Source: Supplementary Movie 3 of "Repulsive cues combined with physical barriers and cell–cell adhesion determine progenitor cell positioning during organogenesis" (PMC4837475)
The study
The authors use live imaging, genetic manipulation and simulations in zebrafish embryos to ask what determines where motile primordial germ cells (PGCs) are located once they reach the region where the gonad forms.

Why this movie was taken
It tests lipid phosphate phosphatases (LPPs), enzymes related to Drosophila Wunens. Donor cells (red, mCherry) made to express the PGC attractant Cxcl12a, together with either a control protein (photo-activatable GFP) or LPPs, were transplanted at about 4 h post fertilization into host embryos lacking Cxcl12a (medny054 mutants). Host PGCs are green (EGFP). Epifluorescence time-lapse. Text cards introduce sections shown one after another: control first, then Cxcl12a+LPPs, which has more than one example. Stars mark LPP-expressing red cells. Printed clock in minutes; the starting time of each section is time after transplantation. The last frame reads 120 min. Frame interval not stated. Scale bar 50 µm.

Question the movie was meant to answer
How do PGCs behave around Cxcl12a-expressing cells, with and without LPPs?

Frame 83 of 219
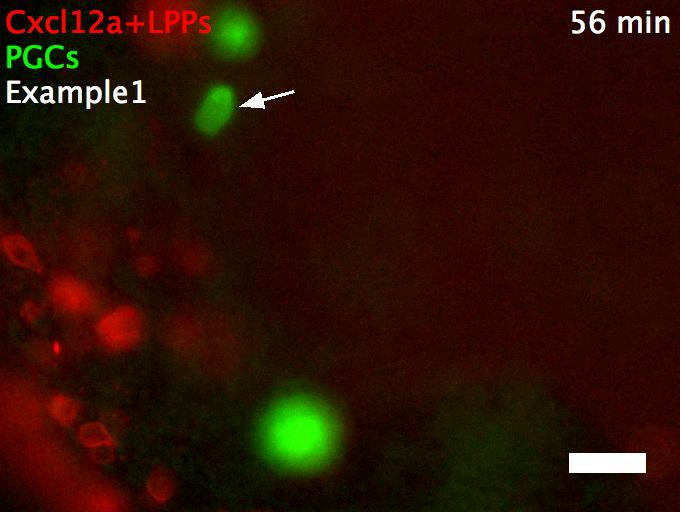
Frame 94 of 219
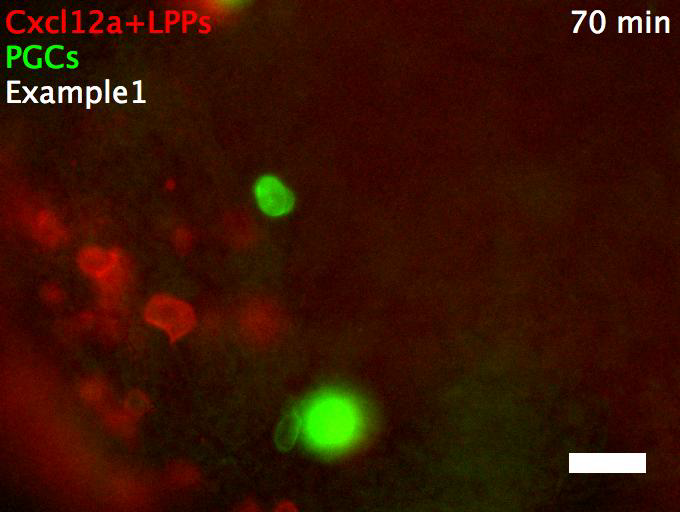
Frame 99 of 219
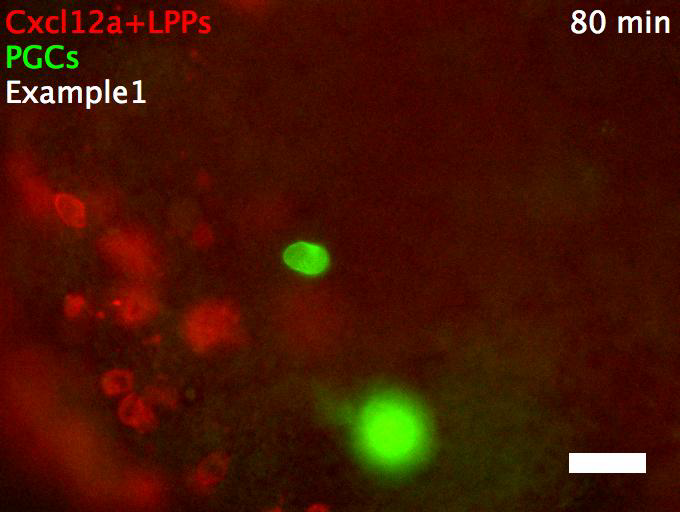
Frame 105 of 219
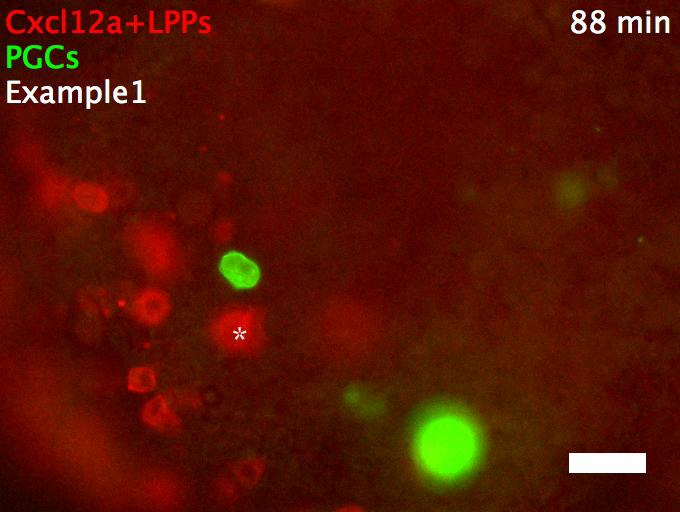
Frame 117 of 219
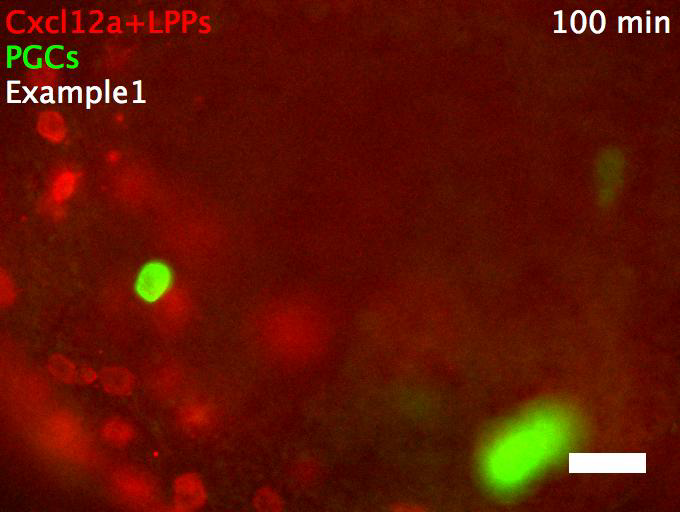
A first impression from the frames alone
In the donor's own frame of reference, the PGC path looks like an approach followed by a sharp deflection at a nearly constant stand-off. Seen: this donor drifts steadily across the field while the PGC crawls. Subtracting the donor's drift by eye gives an L-shaped path. From 56 to 80 min the PGC heads almost straight toward the donor, from roughly 155 to 75 µm between centres. From 80 to 94 min it turns through a large angle and passes at roughly 40-55 µm between centres, then keeps going. Relative to the donor it moves at about 4 µm/min or less between 56 and 80 min, but roughly 7 µm/min or more while bypassing. Inference: the notes describe serial visits and weak retention, but this track also fits turning and faster crawling near an LPP source, a short-range redirecting effect different from failure to adhere. Alternatives are a stronger Cxcl12a source in the denser scatter beyond, and shear between the donor's depth and the PGC's.

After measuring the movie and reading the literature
Germ cell turns once, not around that donor
In this clip one crawling zebrafish germ cell makes one sharp turn, but at 80-95 µm from the donor cell it supposedly avoids, after which it passes that donor on a nearly straight line, so this single track does not show that the donor redirected it or made it faster.

The missing tests come first. Whether a donor turned this germ cell (PGC) needs 3D tracks, host-tissue flow and inactive-LPP donors; the clip offers none. Everything here is 1 PGC, 1 turn and 1 pass, so cause is untested.

Seen: the path relative to the large starred donor (A) is L-shaped, with one turn of about 90-115 degrees near 74-78 min that survives every uniform drift tried. The submitted reading fails on geometry. Before turning, the PGC was not heading for A: its line misses by 87 µm and points at a second, blurred donor, B. The turn is 80-95 µm from A. The later 'bypass' is nearly straight, and a constant-velocity fly-by fits the distances to A within 4.3 µm rms. A 9 µm shift away from A at 86-90 min remains, so a slight bend is not excluded.

Depth makes the distance unsafe. The focus changes at 78-80 min; A blurs while the PGC stays sharp. The stand-off is not general: the same PGC comes to 18-20 µm of another donor, and Example 2 PGCs enter the scatter. The one control pair tracked closes to 12-20 µm and stays.

Speed is genuinely higher relative to A after the turn (5.3 to 7.9 µm/min, p 0.012) and under any rightward drift of 1-4 µm/min, but unchanged in the lab frame (6.1 to 5.8). Donors drift at 0.9-3.9 µm/min, so faster crawling is undecided.

My best explanation, at about 55%, is ordinary re-orientation. The PGC is round and slow at 78 min, then elongates, and published PGCs change heading in apolar phases. Large turns need no close donor: 5 of 11 Example 2 segments at about 90-200 µm from donors turn by 90 degrees or more, though these PGCs are clustered and slower. Against it, only 1 of 4 slow episodes in this track goes with a large turn. Attraction to the denser scatter may have set the new heading (about 25%). Repulsion by B at a projected 41-42 µm is possible (about 8%), but B's depth is unknown and the paper's range is 15-30 µm.

The paper already states that PGCs fail to associate with LPP donors and migrate away, and plots association and approach. I found no turning or speed analysis there. Supplementary Fig. 8 concerns another assay. The 2 other movies opened have no donors.

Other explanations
(a) Re-orientation toward Cxcl12a in the denser scatter to the left: about 25%, and it can coexist with an apolar phase. For: the new run heads there and comes within 18-20 µm of a donor. Against: other donors were nearer at the turn; cue level unmeasured.
(b) Short-range repulsion by LPPs from donor B: about 8%. For: near head-on approach, departure at 93-113 degrees to B's bearing, 41-47 µm projected. Against: B is blurred throughout, so the true distance is larger; the paper's range is 15-30 µm; the same PGC reaches 18-20 µm from another donor; similar turns occur far from donors.
(c) Deflection and faster crawling caused by donor A, the submitted reading: about 3%. For: speed relative to A rises (p 0.012) and there is a 9 µm shift away at 86-90 min. Against: the turn is 80-95 µm away, before the pass, and the pass is nearly straight.
(d) Shear or depth change: likely contributes to the apparent speed-up, since donor drifts span 0.9-3.9 µm/min and focus changes at 78-80 min. As the sole source of the turn: about 5%; the turn survives every uniform drift tried, but depth-dependent shear was not tested.
(e) Obstacle or stiffness-driven turning: about 4%; host tissue is unlabelled, so untested.

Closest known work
Nearest: PMC8260996 (review, opened in passages): PGCs lose and regain polarity and change heading in apolar phases, at random without a cue. Same kind of turn; no LPP donors. It notes that the cellular response of PGCs to phospholipids has not been thoroughly studied.
PMC4837475 (source, opened in passages): same clip and the general claim of avoidance; no track kinematics.
PMC10110502 (opened in passages): PGCs turn or lose polarity on contact with stiff gels, scored against neighbours to control for tumbling; no LPP.
PMC5010735 (opening of abstract only): run and tumble in zebrafish mesendoderm; another cell type.
What is left as new: only the possible non-contact turn near donor B, seen once and unproven.

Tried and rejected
Automatic tracking of B jumped onto A; it was retracked with hand guide points, unused after 94 min. The donor starred at 66 min is lost after about 78-80 min. Six drifts (0-4 µm/min): the turn persists; the speed gain is absent only at zero drift. Constant-velocity fly-by fitted: adequate, with a 7 µm closer approach than predicted at 86 min. Slow or round episodes as a marker of the turn: not specific, 1 of 4. Base rate of turns in Example 2: automatic linking, clustered cells, dim donors below threshold ignored; zero-motion tracks are printed labels and were excluded. Control positions hand-seeded; approximate where cells overlap at 30-32 min. Frame repeats are pauses; A moves smoothly in xy across the refocus.

